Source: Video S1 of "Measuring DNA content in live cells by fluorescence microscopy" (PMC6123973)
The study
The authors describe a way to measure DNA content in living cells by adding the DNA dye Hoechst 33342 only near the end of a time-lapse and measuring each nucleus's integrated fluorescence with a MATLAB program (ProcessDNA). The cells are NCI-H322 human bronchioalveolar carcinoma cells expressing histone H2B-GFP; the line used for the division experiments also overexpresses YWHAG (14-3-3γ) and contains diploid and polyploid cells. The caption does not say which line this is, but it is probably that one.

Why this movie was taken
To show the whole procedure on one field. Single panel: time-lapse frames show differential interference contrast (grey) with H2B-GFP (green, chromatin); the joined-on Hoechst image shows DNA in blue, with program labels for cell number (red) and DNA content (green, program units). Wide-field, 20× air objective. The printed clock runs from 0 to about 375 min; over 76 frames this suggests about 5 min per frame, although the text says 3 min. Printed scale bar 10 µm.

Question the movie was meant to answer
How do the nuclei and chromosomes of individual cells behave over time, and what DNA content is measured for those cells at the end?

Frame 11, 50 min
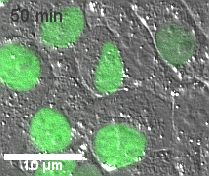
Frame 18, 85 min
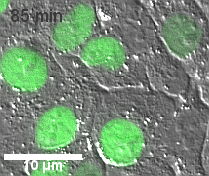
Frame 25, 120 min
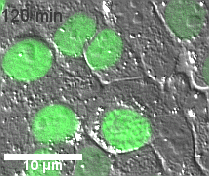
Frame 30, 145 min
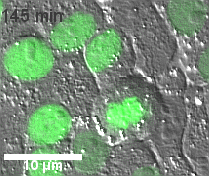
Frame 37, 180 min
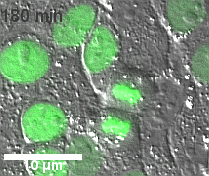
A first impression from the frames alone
Unequal granule inheritance may be set before anaphase, because chromosomes move away from a granule crescent that lags behind. Granules already form a crescent along the mother's lower-left edge from about 85 min, well before prophase. Between 120 and 145-170 min the chromosomes shift toward the central cell by roughly half an interphase nuclear diameter. The crescent moves much less, and the neighbouring lower-left nucleus barely moves, so field drift does not explain the shift. When the sisters part at 175-180 min, the granules lie on the lower daughter's side. Mitotic organelles are often thought to be shared by dispersal. Here the bias looks like the result of earlier polarity plus an off-centre spindle. The notes report the unequal outcome but not this origin. The mechanism is inferred.

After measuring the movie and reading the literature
Chromosomes centre; early granule bias remains unproven
In the single division of this movie the chromosomes move from beside the cell's edge to the middle of the cell, which is ordinary centring, and the movie cannot show whether the granules were already unequally placed before division, because the bright crescent there is partly a shading effect that hides them.

What cannot be tested comes first. There is one division in one movie, one focal plane, no organelle marker, no spindle marker, and 5-minute steps that do not allow single granules to be followed. No claim goes beyond this cell.

The first reader saw chromosomes leave a granule crescent that lagged, and proposed that unequal granule inheritance was fixed before anaphase by polarity and an off-centre spindle.

The chromosome movement is real. Between 120 and 160 min the H2B-GFP centroid rises 21 pixels, about 0.45 nuclear diameters, and neighbouring nuclei show no such drift. Before mitosis the nucleus was pressed against the lower border of a cell extending far above it. Chromatin lay 14-17 pixels below the centre of the hand-traced outline in frames 18-24 and within 1-2 pixels of it, vertically, at frames 30-35. So an eccentric nucleus became a centred plate; an off-centre spindle is contradicted as far as chromosome position can show.

The crescent does lag: its bright texture rises 11 pixels while chromatin rises 21. But it keeps pace with the rising cell edge, and much of it early on is that edge. At 85-125 min it is a bright band paired with a dark line, the shading that differential interference contrast gives a sloping border, and the upper daughter shows the same kind of band without resolvable granules. Real beads lie along it from about 115 min, and another clear row lies on the opposite side of the nucleus.

Was there a bias before mitosis? The measurements disagree. Spot counts place 47-49% below the cell centre in frames 18-28 and 64-65% in frames 30-35. This rise survives jittering the outline, but a time-shift test is only borderline (1/18 and 3/18). More seriously, spots added artificially to the edge band were recovered in only 2 of 7 positions, against 5-7 of 7 elsewhere, so crescent granules are undercounted. Bright texture, which includes edge shading, was already 0.44-0.62 on the lower side early and 0.65-0.69 later. An early bias is neither shown nor excluded.

The final inequality is weak: 8 to 4, 6 to 2 and 8 to 5 spots, lower to upper daughter, none significant.

The source paper reports only DNA asymmetry; all its figures were opened. Unequal lysosome inheritance, mitotic endosome redistribution and one-sided aggresome inheritance are published with identified cargo and many cells.

Verdict: shift confirmed and most likely ordinary centring (about 85%); granule bias before mitosis open; polarity untested; off-centre spindle not supported.

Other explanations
1. First reader's reading, in two parts. (a) Off-centre spindle: contradicted in 1 of 1 cell, the plate is within 2 px of the traced centre vertically at frames 30-35; spindle poles were not imaged; about 5%. (b) Granules already lower-sided before mitosis: for, texture share up to 0.62 and beads in the lower-left edge, poor detection there; against, spot share 47-49% and the upper row, edge relief. Open, about 25%. A polarity cause is untested.
2. Active or passive redistribution to the lower side in prometaphase: for, spot share rises 47->64% and survives outline jitter; against, edge-band blindness (2 of 7), a shift rank of 3/18 at threshold 4, and granules cannot be followed at 5 min. About 20% (about 10% as a biased process).
3. Optics only (granules hidden by nucleus, focus or edge relief, then revealed): for, detector blindness at the edge; against, injected spots on chromatin are recovered in 5-7 of 7 (this tests overlay, not real focus). About 20%.
4. Drift or whole-cell translation alone: drift excluded by neighbouring nuclei; outline movement explains about half the shift.

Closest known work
Nearest: PMC8836802 (opened at passages), unequal inheritance of lysosomes in a subset of human neural stem-cell divisions. Same: unequal vesicle inheritance. Differs: LAMP1 marker, many divisions, fate readout. Nothing in this movie is left as demonstrably new.
PMC6163544 (opened at passages): RAB5 vesicles cluster at poles in late G2/prophase and redistribute in prometaphase. Differs: identified organelle, both poles.
PMC6664238 (opened at passages): review; endosomes and lysosomes stay intact, Rab11 endosomes cluster at centrosomes in prophase.
PMC1750924 (opened at passages): one aggresome at one spindle pole is inherited by one daughter; similar one-sidedness, but a single aggregate.
PMC8014196 (opened at passages): nucleus and centrosome mechanics at mitotic entry; background.
PMC4536468 (not opened, abstract): plates recentre within the spindle; related, not the same as centring in the cell.

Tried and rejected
My first version claimed that the granule bias appears during mitosis and not before. I withdrew it after synthetic spots showed that the detector misses most granules in the edge band (2 of 7 recovered). Automatic tracking lost the dim upper-right and central nuclei, so only two nuclei serve as drift references. Threshold 11 gave too few spots, and at frame 24 it even gave 0.71 below the centre, against my earlier reading. An inner-cell count (28% versus 62%, summed) was not used, because the prophase nucleus fills that zone. A single metaphase frame of 12/19 gives p=0.36 and a Fisher test on illustrative single-frame counts p=0.19. Not possible here: replicate divisions, z-stacks, organelle identity, spindle poles, single-granule tracking at 5 min. The literature quota was used up.

